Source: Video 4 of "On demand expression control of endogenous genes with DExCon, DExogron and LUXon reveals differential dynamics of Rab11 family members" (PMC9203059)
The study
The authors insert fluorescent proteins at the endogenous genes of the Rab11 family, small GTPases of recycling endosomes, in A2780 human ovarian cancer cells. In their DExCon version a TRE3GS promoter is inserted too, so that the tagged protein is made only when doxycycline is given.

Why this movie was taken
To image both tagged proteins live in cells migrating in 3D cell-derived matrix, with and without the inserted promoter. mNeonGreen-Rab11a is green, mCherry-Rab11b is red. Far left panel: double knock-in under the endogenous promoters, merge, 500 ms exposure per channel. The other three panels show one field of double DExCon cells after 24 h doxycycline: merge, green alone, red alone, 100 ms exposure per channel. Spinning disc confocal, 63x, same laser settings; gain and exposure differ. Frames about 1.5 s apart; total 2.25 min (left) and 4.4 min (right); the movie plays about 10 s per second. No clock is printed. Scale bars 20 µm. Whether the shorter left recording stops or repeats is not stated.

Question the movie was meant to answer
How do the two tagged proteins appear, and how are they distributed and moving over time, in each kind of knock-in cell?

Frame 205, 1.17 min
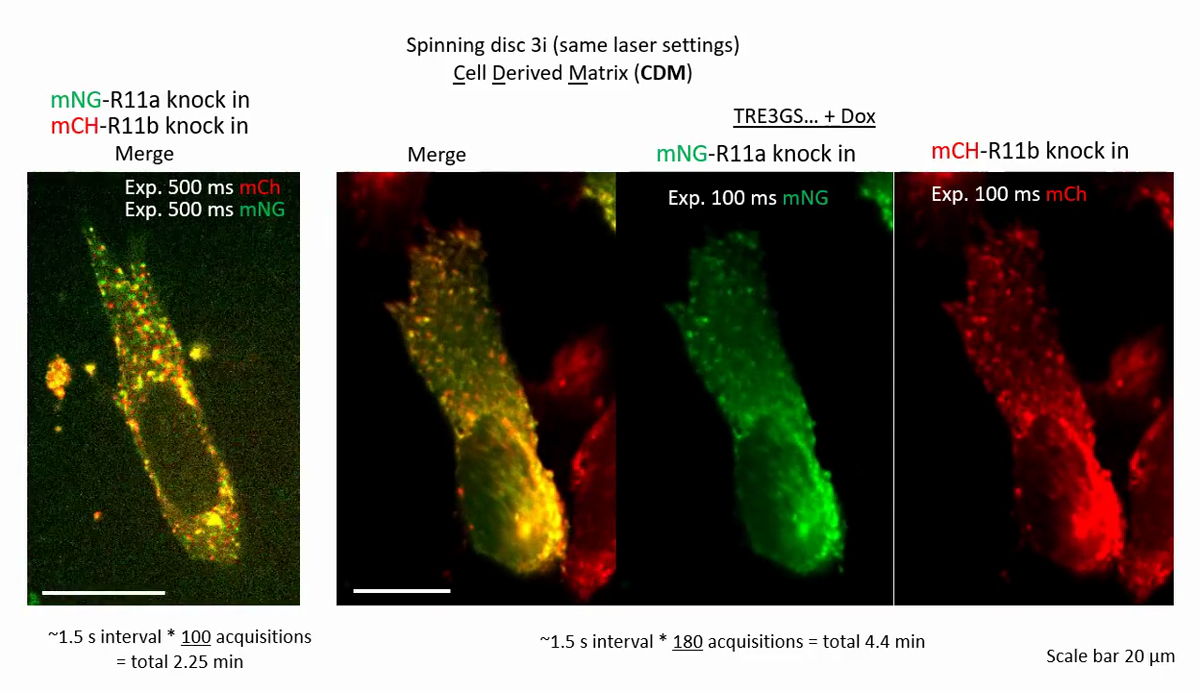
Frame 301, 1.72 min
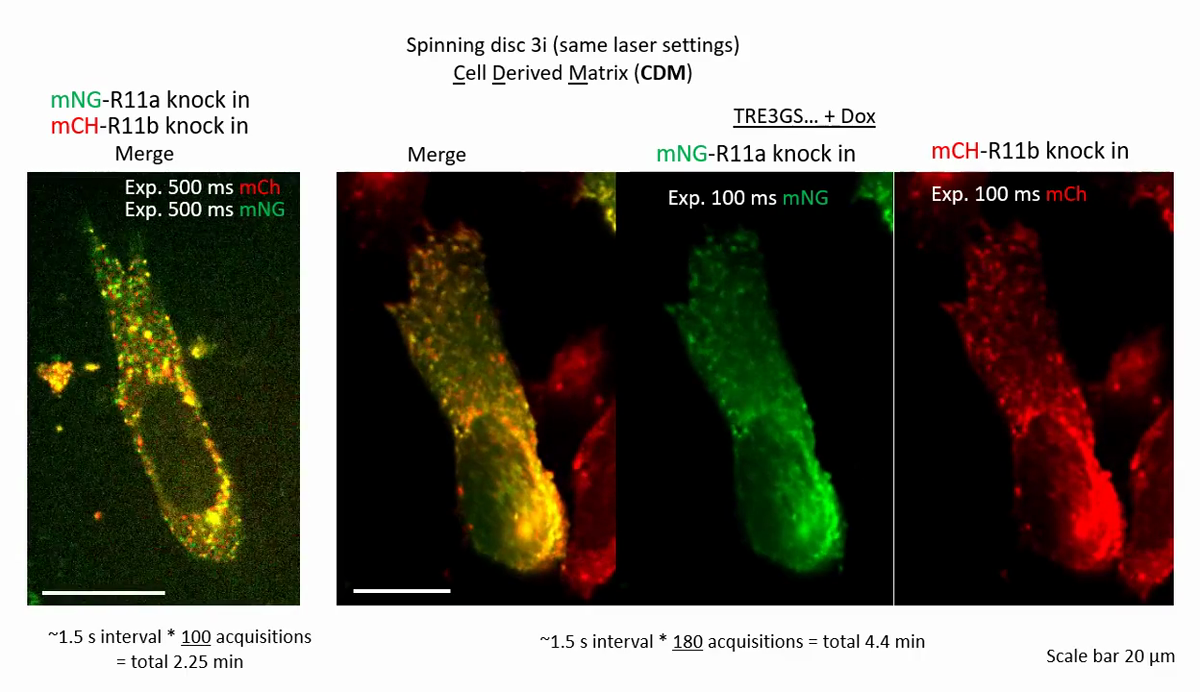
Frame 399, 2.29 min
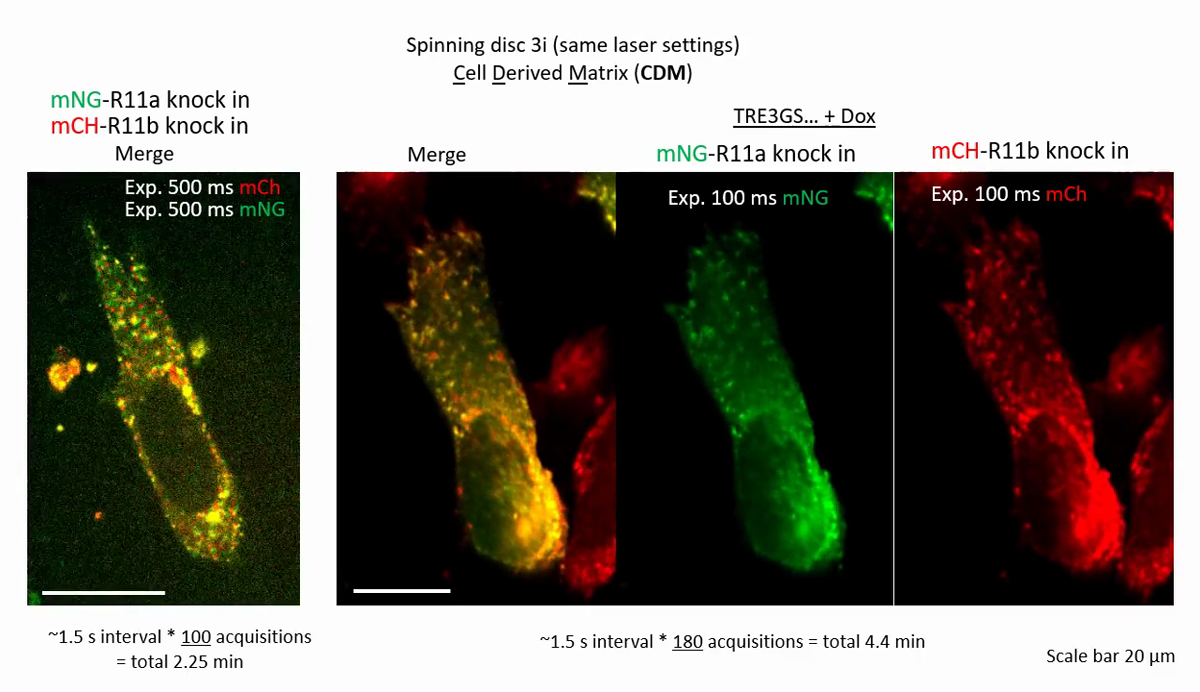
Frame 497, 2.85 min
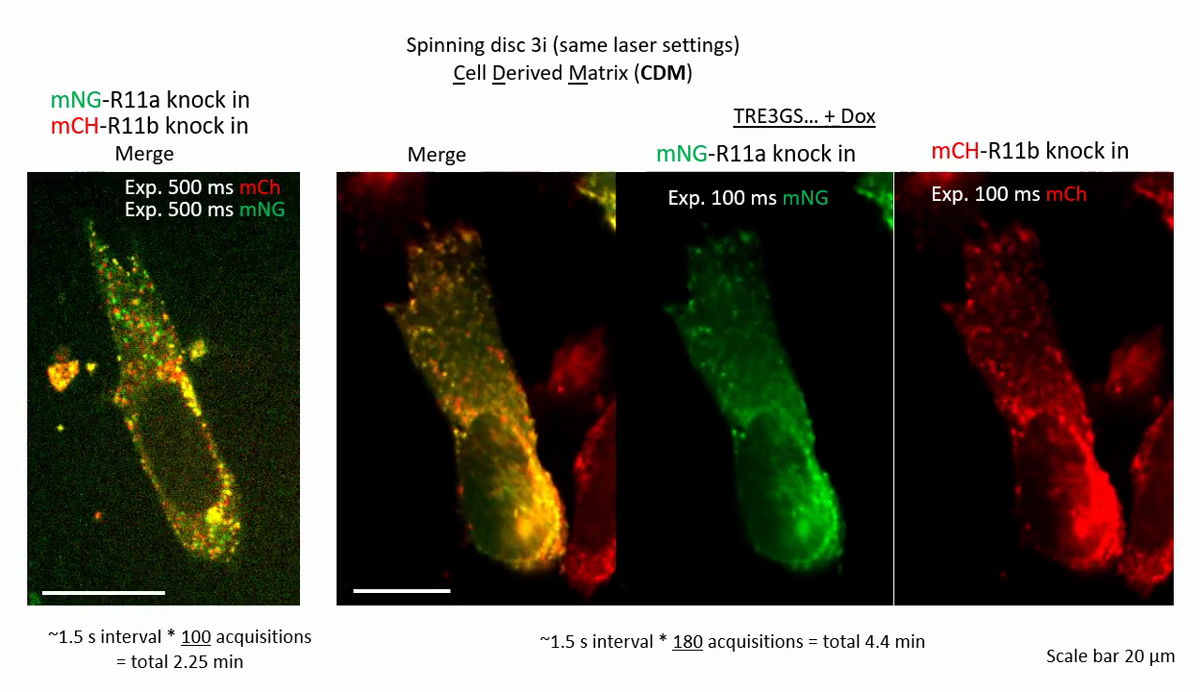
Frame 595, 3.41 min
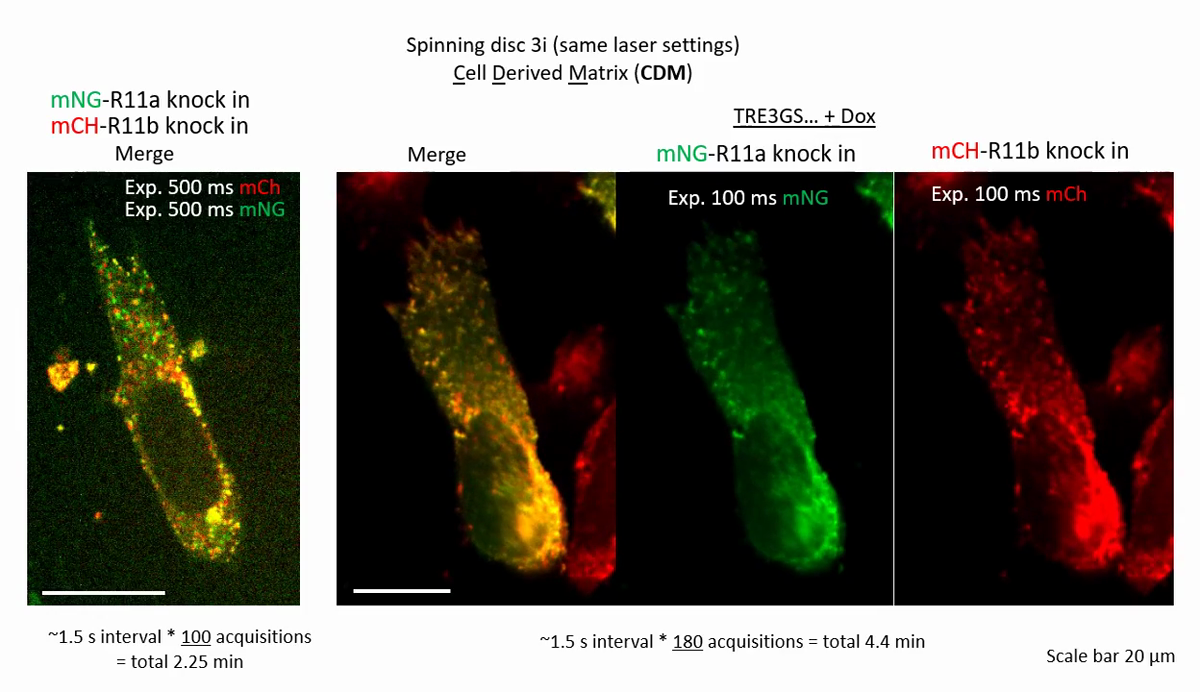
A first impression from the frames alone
A Rab11b-rich patch develops at the nuclear front shoulder of the endogenous-promoter cell, next to a band that keeps both Rabs. Seen: from about 1.9 min, and clearest at 2.26 to 2.51 min, the bodies at the front shoulder become richer in mCherry-Rab11b. The touching flank band keeps both Rabs, and puncta in the extension lean toward Rab11a. My notes record mCherry as the faster-fading tag in this cell, so bleaching alone should push every region toward Rab11a and cannot easily create a local Rab11b gain. The induced cell also has a Rab11b-rich body at a front shoulder, so the site is not peculiar to induction. Inference: Rab11b may be sorted into, or retained longer on, a subset of perinuclear endosomes. Degradative compartments that keep mCherry but lose mNeonGreen signal are an alternative, because mCherry tolerates acid and proteases well. Motion between sequential exposures should average out over many frames in a slow patch.

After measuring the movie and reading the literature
A Rab11b-rich cluster gathers beside one nucleus
In the one suitable cell filmed, a roughly 3-micrometre cluster beside the front of the nucleus gained red-tagged Rab11b over about a minute while green-tagged Rab11a there barely changed; whether this reflects the protein, the red tag or a slow change of focus was not tested.

What cannot be settled comes first. The movie offers one endogenous-promoter cell, one focal plane and sequential exposures, with no lysosome marker and no live tag swap. The cause of the patch is untested.

What is seen is solid. Ahead of a flank band that contains both Rabs, a patch about 3 µm across turns orange-red at the nuclear front shoulder. Its mCherry signal rises from 132 to 198 while the cell loses about a fifth of its mCherry; mNeonGreen goes from 86 to 100. Relative to the cell, the log2 red/green ratio climbs from about zero to 0.65-0.92, while the band ends at zero. None of 41 non-overlapping discs elsewhere in the cell matches the patch gain. Over short intervals, however, other places change as much, so only the slow gain is exceptional. Raw red in the same disc was also high early on.

The first report needs two corrections: the gain begins near 1.3 min, and the recording stops near 2.44 min, so the 2.51 min view is a held image.

The paper attributes split vesicles in this cell to exposure lag, and notes bleaching. Neither makes this patch: it survives averaging and lag shifts, and it gains red against bleaching. Clipping hides some of the gain and may flatter the band's balance.

Red rises while green stays nearly flat, which favours arrival of red-rich compartments over loss of green in place, although green does drop at the last step. Red excess over the whole front grows without matching loss on the left, and the nuclear profile grows by about 13%. Both leave room for a slow plane or shape change that brings an existing body into view.

Identity is open. Persistent red-rich bodies appear in 1 of 3 scorable other movies. A tag-swapped still shows a few mCherry-Rab11a-only puncta, hinting that some red bias follows the tag. The authors count 7.1% Rab11b-only vesicles, with the same tags. Another endogenous cell, Figure 2F, has some orange spots beside its perinuclear cluster, but an overall correlation of 0.927.

The last image of this cell, patch included, is printed without comment in Figure 2—figure supplement 2F. The finding is a real, unremarked event in one cell; Rab11b-specific sorting is possible but not established.

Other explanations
1. Lag between 500 ms exposures (the paper's explanation for split vesicles in this cell): about 5% for this patch; it survives averaging and lag shifts.
2. Bleaching or display scaling: about 3%; raw local red rises while the cell dims.
3. Saturation: lowers the patch's apparent gain and cannot create it; it can flatter the band's balance.
4. Slow plane or shape change bringing a pre-existing red-rich body into view: about 35%, a form of arrival. The dark nuclear profile grew from 5397 to 6105 px, about 13%, which speaks for a plane or shape change, though the threshold is sensitive to bleaching. Green sharpness at the rear and in the extension stayed steady, against gross defocus.
5. In-place loss of mNeonGreen (acid or proteolysis): about 10% as main driver; green loss is small and late. Tag-swapped still, Fig 2 supp 2A, shows a few red-only puncta of mCherry-Rab11a, so some red bias may follow the tag; a still cannot exclude motion.
6. Live sorting of Rab11b from Rab11a on the same membranes: about 15%; no test separates it from arrival.

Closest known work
Nearest: PMC9203059 (source, opened). Same cell and end image are printed, and Rab11b-only vesicles are counted in triple knock-in cells. Left as new: the measured timing and local red gain of one shoulder patch against bleaching.
PMC8214760 (opened): overexpressed GFP-Rab11a and GFP-Rab11b colocalise strikingly and are perinuclear in HeLa; Rab11 vesicles transiently meet lysosomes, mostly at the cell tips. No Rab11b-rich patch.
PMC3931630, PMC10085801 (abstracts only): lysosomal environment quenches or degrades tags; red proteins can be cleaved and accumulate. Luminal or other lysosomal proteins, not a cytosol-facing Rab, which would need autophagic delivery.
PMC12003269 (abstract only): distinct RAB11B role in gut mitochondria; not this localisation.

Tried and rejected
Lag, bleaching, misregistration and saturation as sole causes. Relocation from the left shoulder: no matching loss. Induced cell of Video 4 as a quantitative replicate: scored maxima sit at the cell edge near an mCherry-only neighbour, so discarded. Videos 10 and 11: blended colours. The first null compared unequal time gaps; redone with equal windows. Four literature searches, open-access titles and abstracts only, found no report of this patch.

